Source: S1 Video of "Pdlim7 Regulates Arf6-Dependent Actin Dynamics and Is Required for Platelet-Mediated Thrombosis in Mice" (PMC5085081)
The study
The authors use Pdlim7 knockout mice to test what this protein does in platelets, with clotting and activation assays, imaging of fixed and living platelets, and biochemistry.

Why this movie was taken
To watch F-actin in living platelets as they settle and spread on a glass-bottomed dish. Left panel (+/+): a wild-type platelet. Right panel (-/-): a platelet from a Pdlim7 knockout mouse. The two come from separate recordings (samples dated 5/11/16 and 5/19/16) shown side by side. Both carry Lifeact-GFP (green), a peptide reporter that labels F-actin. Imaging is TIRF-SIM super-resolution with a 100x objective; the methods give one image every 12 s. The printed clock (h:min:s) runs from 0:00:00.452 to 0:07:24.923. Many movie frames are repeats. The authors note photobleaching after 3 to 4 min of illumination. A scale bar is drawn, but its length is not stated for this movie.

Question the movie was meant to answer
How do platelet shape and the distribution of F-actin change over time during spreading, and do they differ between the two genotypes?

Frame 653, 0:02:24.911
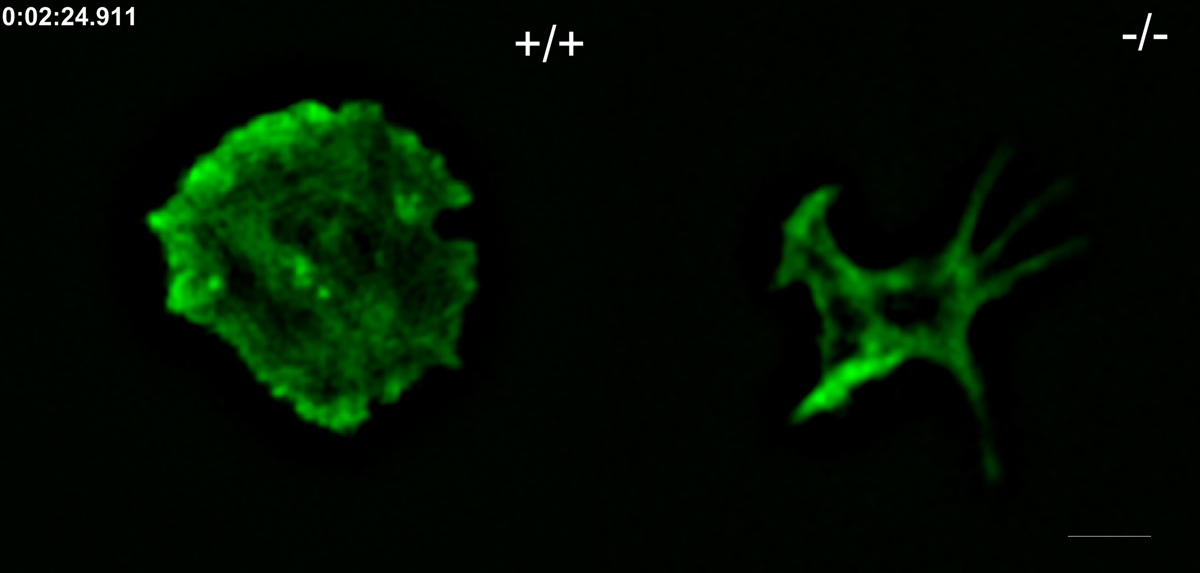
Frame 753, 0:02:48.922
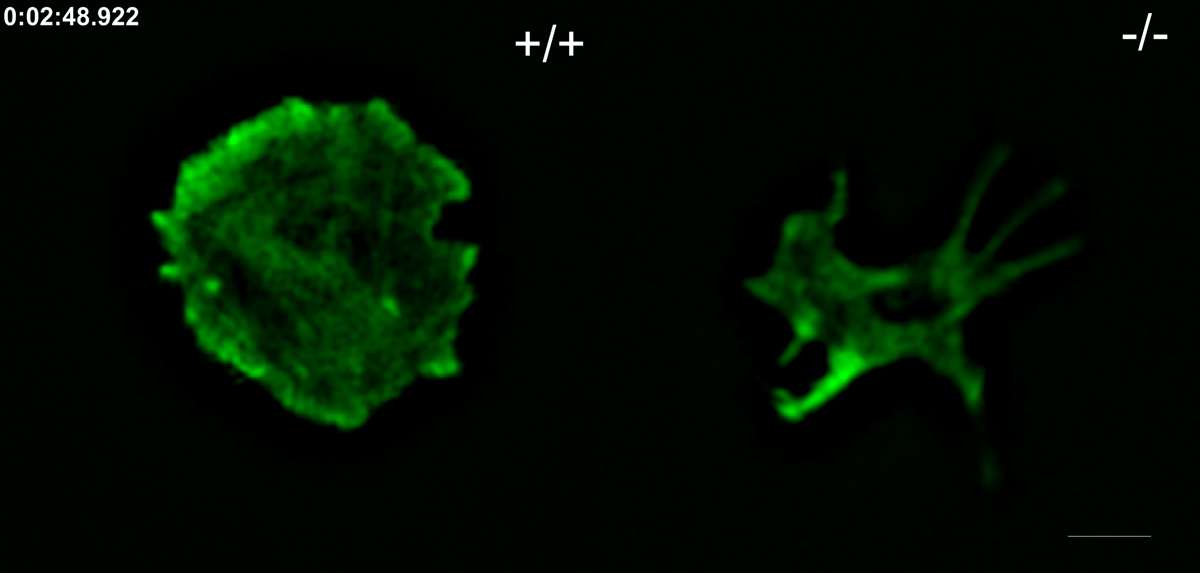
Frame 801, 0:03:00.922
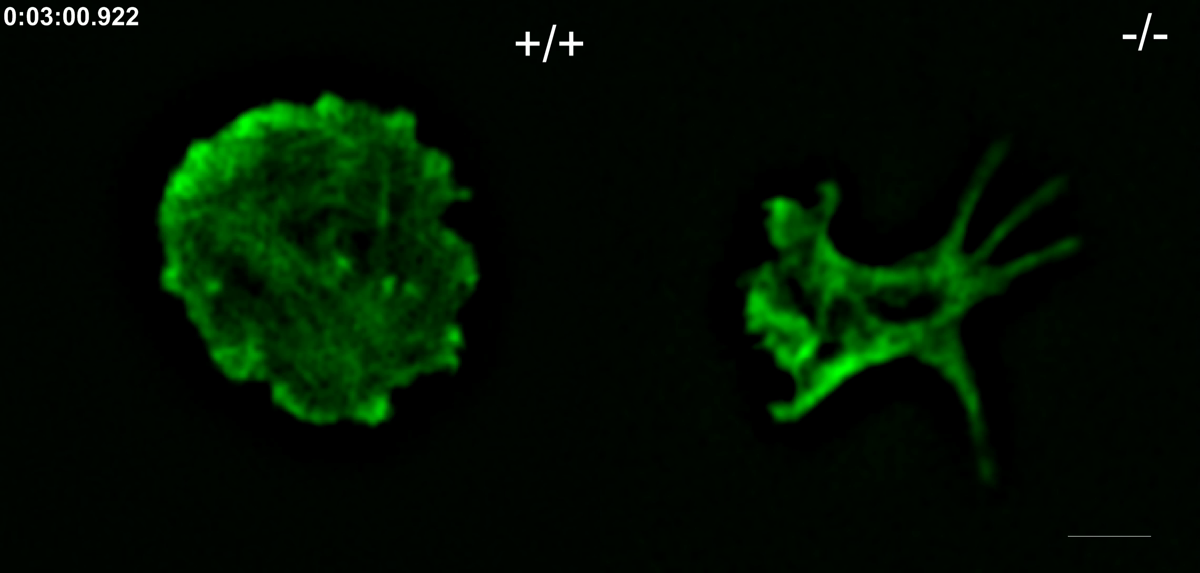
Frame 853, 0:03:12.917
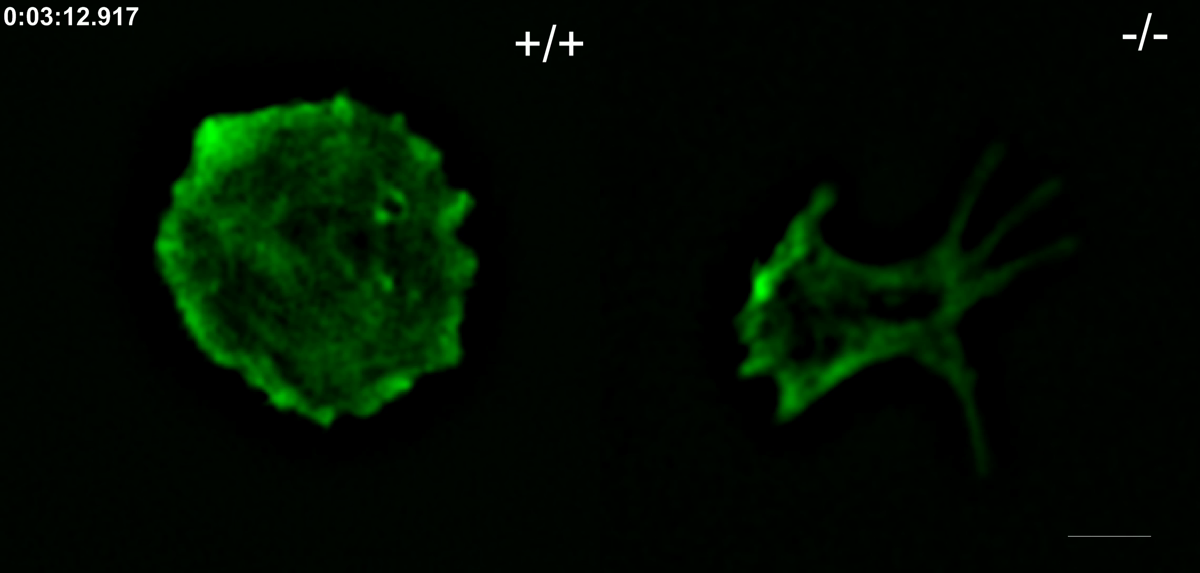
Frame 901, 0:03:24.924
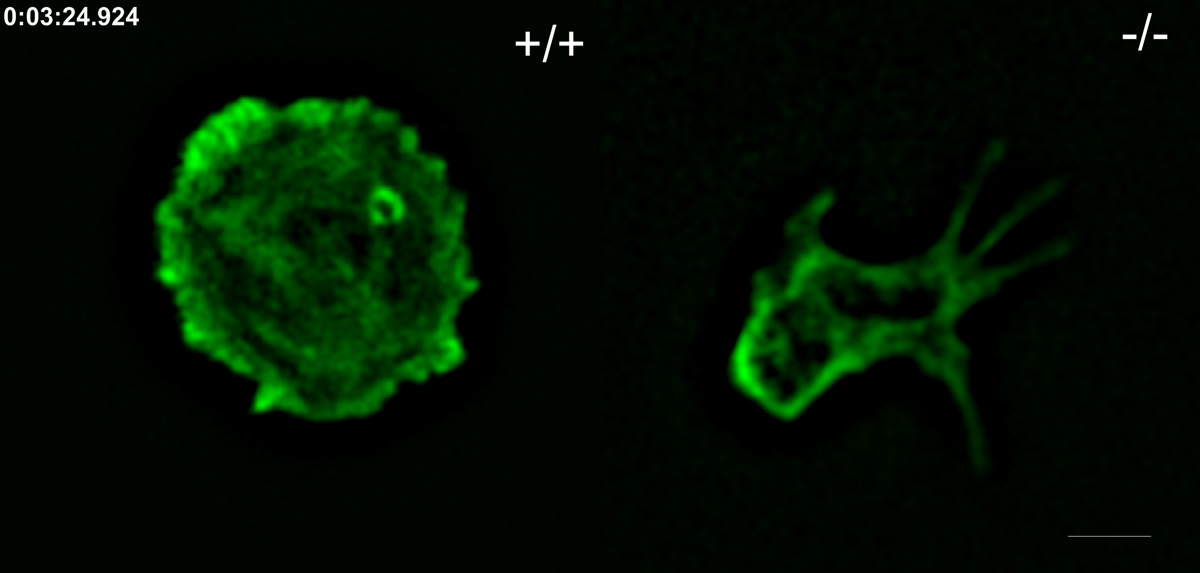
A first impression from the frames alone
The long-lived F-actin ring appears just inward of a notch that has just closed, where a focus already stood. In the frames, a notch holds between two lobes from 2:24.9 to 2:48 and is mostly filled at 3:00. At 3:12 a small F-actin ring with a dark core appears a short way inward of it. A diffuse focus lies at nearly the same place at 2:24.9. Inference: the merging lobes may have trapped a pocket of membrane or fluid, or left a patch of strained membrane, which then gained an actin coat. This gives the ring a possible origin, which the notes leave open. The proximity could be chance, because the ring is not on the notch itself.

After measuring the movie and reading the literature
Platelet actin ring not explained by notch closure
In one of two wild-type platelets filmed, a small, long-lived actin ring appears about 1 µm inside an edge notch that is filling in, but a dark spot was already at that place while the notch was open, so there is no good evidence that closing the notch made it.

As a wild-type platelet spreads, lamellipodia web over its filopodia and the gaps between lobes fill. The first reader saw a small actin ring inward of one such gap and proposed that closing lobes trapped membrane or fluid, where a focus already stood. The decisive tests, membrane and fluid dyes and many rings scored against closures, cannot be run: there is one channel and one ring.

The ring is real, in one of two wild-type platelets. It appears at frame 853, about 0.6 µm across by the Fig 9 scale, and persists as a ring, C or compact patch for at least four minutes. Two of 39 images in this platelet and none of 37 in the S2 platelet pass a strict ring score; both are this ring. The notch is real too, but is still 36 px deep at 3:00 and 22 px deep when the ring appears.

The proposed link is not supported. The focus at 653 is gone in the next three images, at fixed positions and along the path given by the ring's own drift. That path does point back to the focus, so a recurrent or out-of-field structure stays possible. Frame 653 also follows a splice, probably hiding about 24 s. A dark spot sits at the future ring core in the two images before the ring, while the notch is open about 1.1 µm away, the wrong order for trapping. Yet about 3 of 17 dark spots persist equally well, and the later core is not always dark, so this too is only suggestive. The notch fills outward with no visible pinched-off pocket. Nearness is weak: 12% of equally deep points lie as close to this notch, 75% to any closure. The one deep S2 notch followed, partly fenced by a protrusion, left no ring.

The best reading, at about 40%, is actin around an internal compartment unrelated to the notch. What is seen is actin and a dark centre; the compartment is inference. A long-lived nodule is the main rival: nodules have similar size but a median life of 22 s. Actin coats on fused granules are known in Lifeact mouse pancreas. Only the ring's long life is unusual, and it rests on one structure.

The paper prints the ring unmarked in Fig 9. The passages read do not mention it, and Figs 4-8 and S3 show no clear counterpart.

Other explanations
1. Long-lived nodule or podosome-like adhesion, about 25%. For: 0.6 µm vs published 0.50±0.12 µm; C-shaped and bright foci at 453-501 (84 and 74 px from the edge) and 653 in the same platelet without a closed notch. Against: published median lifetime 22.1 s and absence from fully spread platelets.

2. The 653 focus is an earlier phase of the same structure (recurrent, or moving out of the TIRF field), about 15%. For: the ring drifts inward about 16 px from 853 to 1001, and extending that back reaches about x 414 at 653, near the focus at 410. Against: three images at or below the 47th percentile along that path, with no focus.

3. Notch closure traps membrane or fluid (first reader), about 10%. For: against this notch alone, 12% of points at equal depth lie as close (5.6% with the 801 apex). Against: allowing all hand-listed closures 75% do, deep ones only 43%; dark spot precedes closure; 1 of 1 S2 notch left no ring.

4. SIM or display artefact, or other, about 10%. Against: persistence over 4 min on a slow drift.

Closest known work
PMC4458878 (opened), nearest: platelet actin nodules by SIM and TIRF of Lifeact-GFP mouse platelets. Same cell, reporter and size. Differs: median lifetime 22 s, early spreading. Left as new: one structure lasting at least 4 min in one spread platelet.
PMC3388092 (opened): F-actin coats form after granule fusion in Lifeact-EGFP mouse pancreas. Same: actin built round a compartment. Differs: tissue; a fluid dye proves fusion there.
PMC8355319 (opened): macropinosomes mostly form by collision of adjacent ruffles. Same: trapping idea. Differs: macrophages, membrane markers.
PMC8185649 (opened): WAVE complex at saddle-shaped and closing edges. Differs: acts at the closing edge, not about 1 µm inward.
PMC4370635 (abstract only): ARF6-driven ventral actin rosettes in cancer cells, a lead only.

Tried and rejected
Focus-to-ring continuity: fails at fixed positions and along a back-extrapolated path. Nearness: 12% for one chosen notch, 75% for all hand-listed closures. Speed argument (a pocket would have to move 47 px in one step): weakened, because the ring drifts faster at first (about 16 px from 853 to 1001) than later, so it is not used as proof. Ring detector: only scores above 0.9 single out this ring; 0.6-0.8 also come from puncta beside gaps. Mask notches after about 1201 are partly spurious and unused. Literature searches for platelet macropinocytosis or granule coats gave no direct platelet precedent, limited to titles and abstracts.

